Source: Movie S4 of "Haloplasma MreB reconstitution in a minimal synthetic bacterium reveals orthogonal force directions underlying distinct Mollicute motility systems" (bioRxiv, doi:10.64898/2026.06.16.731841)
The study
MreB is a bacterial actin homolog. Haloplasma contractile, a Mollicute in which no peptidoglycan layer has been detected, has seven mreB genes. The authors put these genes, all together or in smaller sets, into the minimal synthetic bacterium JCVI-syn3B and examine cell shape and behaviour.

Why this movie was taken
To place native Haloplasma beside the engineered strain. Left panel: H. contractile, which has coccoid bodies with tentacle-like protrusions, between sealed coverslips. Right panel: syn3B-Halo7, which is syn3B carrying all seven Haloplasma mreB genes; syn3B cells were observed in buffer with methylcellulose in a tunnel slide. Both appear to be phase-contrast images, with no fluorescent marker; grey levels do not report any protein. The printed clock runs from 0.0 to 0.5 s over 16 frames, about 1/30 s apart. Scale bar 5 µm, drawn in the left panel; whether it also applies to the right panel is not stated.

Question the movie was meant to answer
What, if anything, changes in the shape and position of the cells in each panel over time, and how do the two panels compare?

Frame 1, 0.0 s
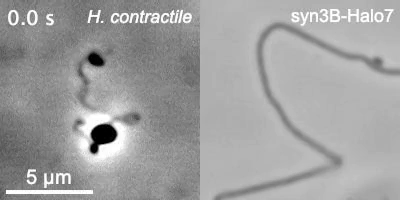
Haloplasma contractile has no detected peptidoglycan, so its shape must come from its membrane and internal cytoskeleton. In walled bacteria, MreB polymerises with ATP into membrane-bound filaments that guide wall synthesis. With no wall to build, Haloplasma's seven MreBs probably act on the membrane more directly, bending or supporting it. The experiment asks how much of this the genes can reproduce in syn3B, a minimal cell that is normally roughly spherical and has no MreB of its own.

The Haloplasma cell has a dense coccoid body about 1.5 µm across with a small dense lobe against it, perhaps a bud or a second body. Thin tentacles leave the main body: a short curled one, a club-ended one, and a wavy one running toward a smaller dense body about 4 µm away. Its repeated bends suggest a coiled or helical shape, though a slack tether could look similar.

The syn3B-Halo7 cell, or chain of cells, is a long, nearly uniform filament with a broad curve, one sharp kink and a small bulge, and no coccoid body. The added MreBs may therefore hold a wall-less membrane in an elongated form. A single frame cannot show whether either shape is actively moving.

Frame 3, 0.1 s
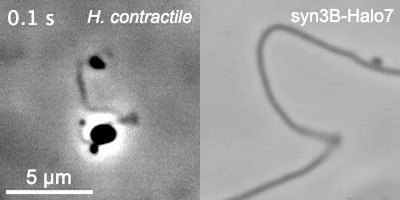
Both organisms are changing shape within about a fifteenth of a second, too fast for growth, so existing structures must be bending or rotating. In syn3B-Halo7, the kink and its flanking arms swing in one direction across both steps while the broad loop above barely moves. The corner stays sharp as it turns, and the lower arm becomes bowed. The nearby anchored-looking loop argues against bulk flow, and thermal motion of a long filament in viscous methylcellulose should be smaller, so the filament is probably generating force internally. Added MreB filaments might do this by changing the curvature or twist of the membrane, perhaps between oppositely twisted segments as in Spiroplasma, but no handedness is visible here.

In Haloplasma, the main body stays put while the connecting tentacle loses most of its bends. The smaller body moves slightly closer, so the tentacle was not simply pulled taut; rotation or tighter coiling are possible, which weakens the earlier slack-tether idea.

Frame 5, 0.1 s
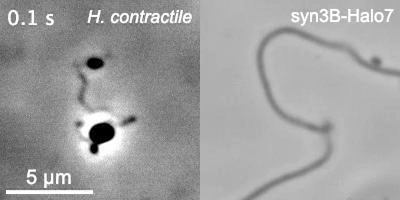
Both cells keep bending, and in Haloplasma the shape change reverses. The straightened tentacle regains its bends within one step and keeps them, although its ends move little, so it was not permanently stretched. A curved filament rotating about its axis or cycling through coiling would do this; thermal wobble of a flexible tentacle remains possible. The smaller body turns, perhaps twisted by its attachment, and the main body rocks by about 0.1 µm while its adjoining lobe stays fixed, as if pivoting on it. The club-ended tentacle goes from a blurred fan to a narrow rod, probably because it was sweeping during the earlier exposure.

In syn3B-Halo7, the kink keeps moving in the same direction, toward the loop, faster in the first step, and its tip darkens into a small knob. The corner opens, and the bowed lower arm tightens into a separate rounded bend beside it. The arm near the bulge becomes wavier and the loop's top shifts too, so the loop is not anchored. Curvature is changing at several places, as expected if internal filaments vary membrane bending or twist along the cell, but MreB's role is inferred.

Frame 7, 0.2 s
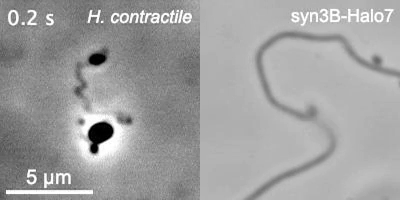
Both cells keep redistributing curvature, and in syn3B-Halo7 this now happens at two separate sites. The kink continues toward the loop at a steady 0.6 µm per step and its dense tip curls into a small hook, while the rounded bend below moves much less, so the stretch between them lengthens in view. That stretch also looks faint, probably because it tilts out of focus, so part of the motion may be three-dimensional. Meanwhile the gentle wave between loop and bulge sharpens into a new corner and the loop's top flattens, yet the bulge hardly moves. Local changes in MreB-driven bending or twist could do this, but force transmitted along one elastic filament could too.

In Haloplasma, the tentacle sharpens into a tight zigzag even as the smaller body tilts and moves about 0.2 µm away from the nearly stationary main body. Simple slackening would not predict that; rotation or recoiling of a helical tentacle fits better. The club-ended tentacle bends and blurs again, so it is still moving, whether driven or thermal.

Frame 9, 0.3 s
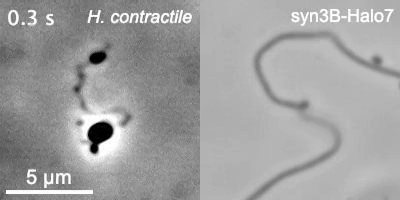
Bends now appear to travel along the syn3B-Halo7 filament, rather than just swinging with it. The corner between loop and bulge moves toward the loop, slowly and evenly (about 0.2 µm per step), while the bulge stays put; the stretch beside the bulge therefore lengthens as the loop's top shortens. A moving boundary between differently curved or twisted segments would do this, as in Spiroplasma's travelling kinks. MreB could drive it, but passive elastic relaxation remains possible.

The lower kink also shifts toward the loop, almost all of it in the first step, and then nearly pauses. The faint stretch now visibly leaves beside the dense knob, so the kink may be a tight out-of-plane turn, a tiny loop or a second bulge.

In Haloplasma, the zigzag gives way to dark spots along a gently curved tentacle, probably coil turns seen end-on, though real swellings could look similar. The smaller body edges farther from the nearly stationary main body. The club-ended tentacle resolves into a hook, so its "club" was probably a bent tip.

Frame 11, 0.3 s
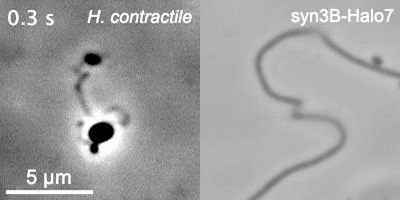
The syn3B-Halo7 filament reconfigures its tight turn, showing what the knob was. After its near pause the knob opens into a Z-shaped fold, two sharp reversals joined by a very short segment, so it was probably a tight fold or tiny loop seen nearly end-on rather than a second bulge. The faint stretch beyond it darkens as it comes back into focus, supporting three-dimensional motion. Meanwhile the corner near the loop keeps travelling away from the stationary bulge, by about 0.7 µm and mostly in the first step, and the loop's top rounds off. This continued progression suggests a moving boundary in curvature or twist, possibly set by MreB, though elastic relaxation is not excluded.

In Haloplasma, the smaller body turns by roughly a quarter to a third of a right angle, carrying its short outer protrusion with it, and shifts about 0.3 µm sideways. The tentacle re-forms a zigzag, then a bowed stretch with a tight bend near that body, suggesting torque through the tentacle. One dark spot persists, so it may be a fixed bend or swelling. The main body stays almost put.

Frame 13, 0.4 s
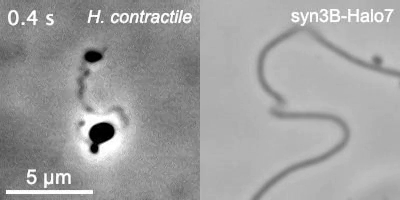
In syn3B-Halo7, the loop is now being shortened from both ends, as two bends travel along the filament toward it. The Z-shaped fold advances at a fairly even pace, lengthening the arm below while the arm above shortens. At the loop's other end, the corner moves farther from the nearly stationary bulge and sharpens, mostly in the second step. The fold's short connector is hard to resolve, but its two sides move together and are probably still joined. Both bends could be boundaries between regions of different curvature or twist, with the neighbouring regions growing at the loop's expense. MreB could power this; elastic relaxation remains possible.

In Haloplasma, the bowed tentacle returns to a tighter wavy form while the smaller body tilts and edges farther from the stationary main body, again fitting rotation or recoiling better than slackening. The prominent mid-tentacle spot disperses, arguing against a fixed swelling there. The hooked tentacle opens, then arches again, so it remains flexible.

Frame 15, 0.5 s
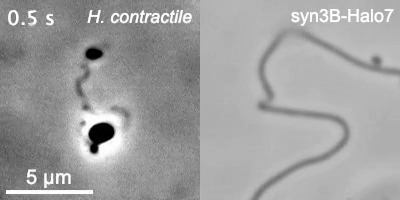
The syn3B-Halo7 filament keeps shrinking its loop from both ends. The Z-shaped fold moves about 0.7 µm onward, so the arm below lengthens while its rounded far bend stays nearly still, and the two sides of the fold now visibly meet, supporting a continuous cell rather than a break. The corner at the loop's other end travels farther from the stationary bulge, mostly in the second step, and rounds off as its apex fades, probably by tilting out of focus. The rounded bend stays about 15.5 µm from the bulge measured along the cell, so the cell is not simply sliding through a fixed shape: the fold and corner move along it. Such sustained bend travel fits switching of curvature or twist, possibly by MreB, but elastic relaxation is not excluded.

In Haloplasma, the tentacle sharpens into a zigzag, then smooths into broader waves. The smaller body tilts and rocks back while edging away from the nearly stationary main body, so the coupling stays reversible. Both systems bend thin processes rapidly, but Haloplasma bends its tentacles while its bodies only tilt or rock, whereas the engineered cell bends along much of its length.

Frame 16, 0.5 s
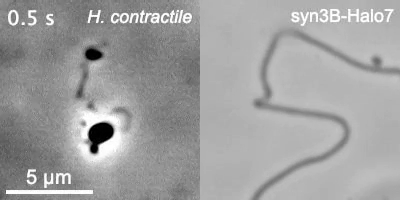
The Haloplasma tentacle straightens again, as it did near the start, so its bends come and go repeatedly. Within one step its waves give way to a nearly straight rod, yet the smaller body barely moves and, if anything, edges toward the nearly stationary main body, so pulling did not straighten it. The bodies are now about 4.6 µm apart, against 4.2 µm when the tentacle was last this straight. Haloplasma is known to switch between stretched straight and corkscrew-like contracted shapes [PMC8432965], but no matching change in span is seen here, so a helical or bent filament rotating to a new view fits better; uncoiling or thermal bending remain possible. A gap opens between the rod and the spot near the main body, probably because that stretch left focus, though a break cannot be ruled out.

In syn3B-Halo7, the Z-shaped fold advances slightly, lengthening the arm below it, and the corner moves a little farther from the bulge, while the arm above loses its bow and the loop's top tightens into a sharper shoulder. Curvature is thus becoming concentrated at the bends. Switching between MreB-shaped segments could do this, but straightening of an elastic arm would look similar. The bulge and the lower rounded bend stay put.

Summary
Both cells lack a peptidoglycan wall, so their shapes must come from membrane and internal cytoskeleton. MreB filaments can bind and bend membranes, but their activity here is inferred.

In *H. contractile*, thin tentacles bend while the main body only rocks by about 0.2 µm, as if pivoting on its fixed adjoining lobe. The tentacle running to the smaller body loses most of its bends by 0.1 s, soon regains them, looks spotted at 0.3 s and wavy at 0.4 s, and is a straight rod by 0.5 s. The smaller body tilts, and its distance from the main body stays between 4.1 and 4.7 µm with no clear relation to how straight the tentacle is, so rotation fits better than simple stretching.

The syn3B-Halo7 cell, or chain, stays a narrow filament but changes curvature along much of its length. Its sharp kink moves toward the broad loop, leaving a rounded bend behind by 0.1 s, nearly pauses as a dense knob around 0.3 s, then opens into a Z-shaped fold and moves on. Meanwhile a second corner travels away from the nearly stationary bulge, so the loop shortens from both ends. Boundaries between differently curved or twisted segments could do this, as could elastic relaxation.

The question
Partly answered. Both cells change shape within 0.5 s, and neither shows clear net travel. *Haloplasma* keeps compact bodies and bends mainly its tentacles (compare 0.0, 0.1 and 0.5 s). The engineered filament has no coccoid body, and its bends move along it (0.0, 0.1, 0.3 and 0.5 s). The panels thus share rapid bending of thin processes, but not overall body plan.

The movie cannot show that MreB causes the motion. It has one example of each organism, no syn3B without the genes, different mounting conditions, and no protein label. In the study's other movies, parental syn3B cells are small and roundish, other syn3B-Halo7 filaments show similar moving corners and folds, and one filament carrying a single *mreB* gene (A2) shifts far less over half a second. That makes purely thermal bending less likely here, but is not a matched control. Half a second is also too short to judge swimming or a repeated cycle in the filament.

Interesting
1. Two bends converge on one loop in syn3B-Halo7. The fold shifts about 5.5 µm in 0.5 s and the corner about 3.6 µm along the cell in the last third of a second, each roughly 10 µm/s if the scale bar applies; the filament has the same apparent width, about 0.37 µm, as in a separately scaled movie of this strain, so it probably does. Spiroplasma kinks travel at about 10 µm/s too [PMC13310574]. From 0.3 s the lower rounded bend stays about 15.5 µm along the cell from the bulge, so the bends move along the cell rather than the cell sliding. I am confident of the travel, unsure of the drive: the study's animated model has Haloplasma cells curve by shortening along the axis, where Spiroplasma twists, and this movie cannot separate the two. Energy depletion, strains lacking individual *mreB* genes and three-dimensional tracking would test it.

2. The *Haloplasma* tentacle alternates between wavy and straight, and is straight both at 4.2 µm and at 4.6 µm between bodies. Haloplasma is reported to switch between stretched straight and corkscrew-like contracted shapes [PMC8432965], but here straightening does not lengthen the span. It may be a rotating helix; I am moderately sure, since recoiling, thermal bending and defocus remain possible. Three-dimensional imaging, and comparing fluctuations before and after energy depletion, would help.

3. The syn3B-Halo7 bulge sits against the filament's side throughout and moves by less than about 0.1 µm while the filament bends nearby. It may be a side bud, a small round cell, a surface attachment or an adhering particle; confidence is low. Membrane dye would show continuity, and non-stick coverslips would test whether anchoring shapes the motion.

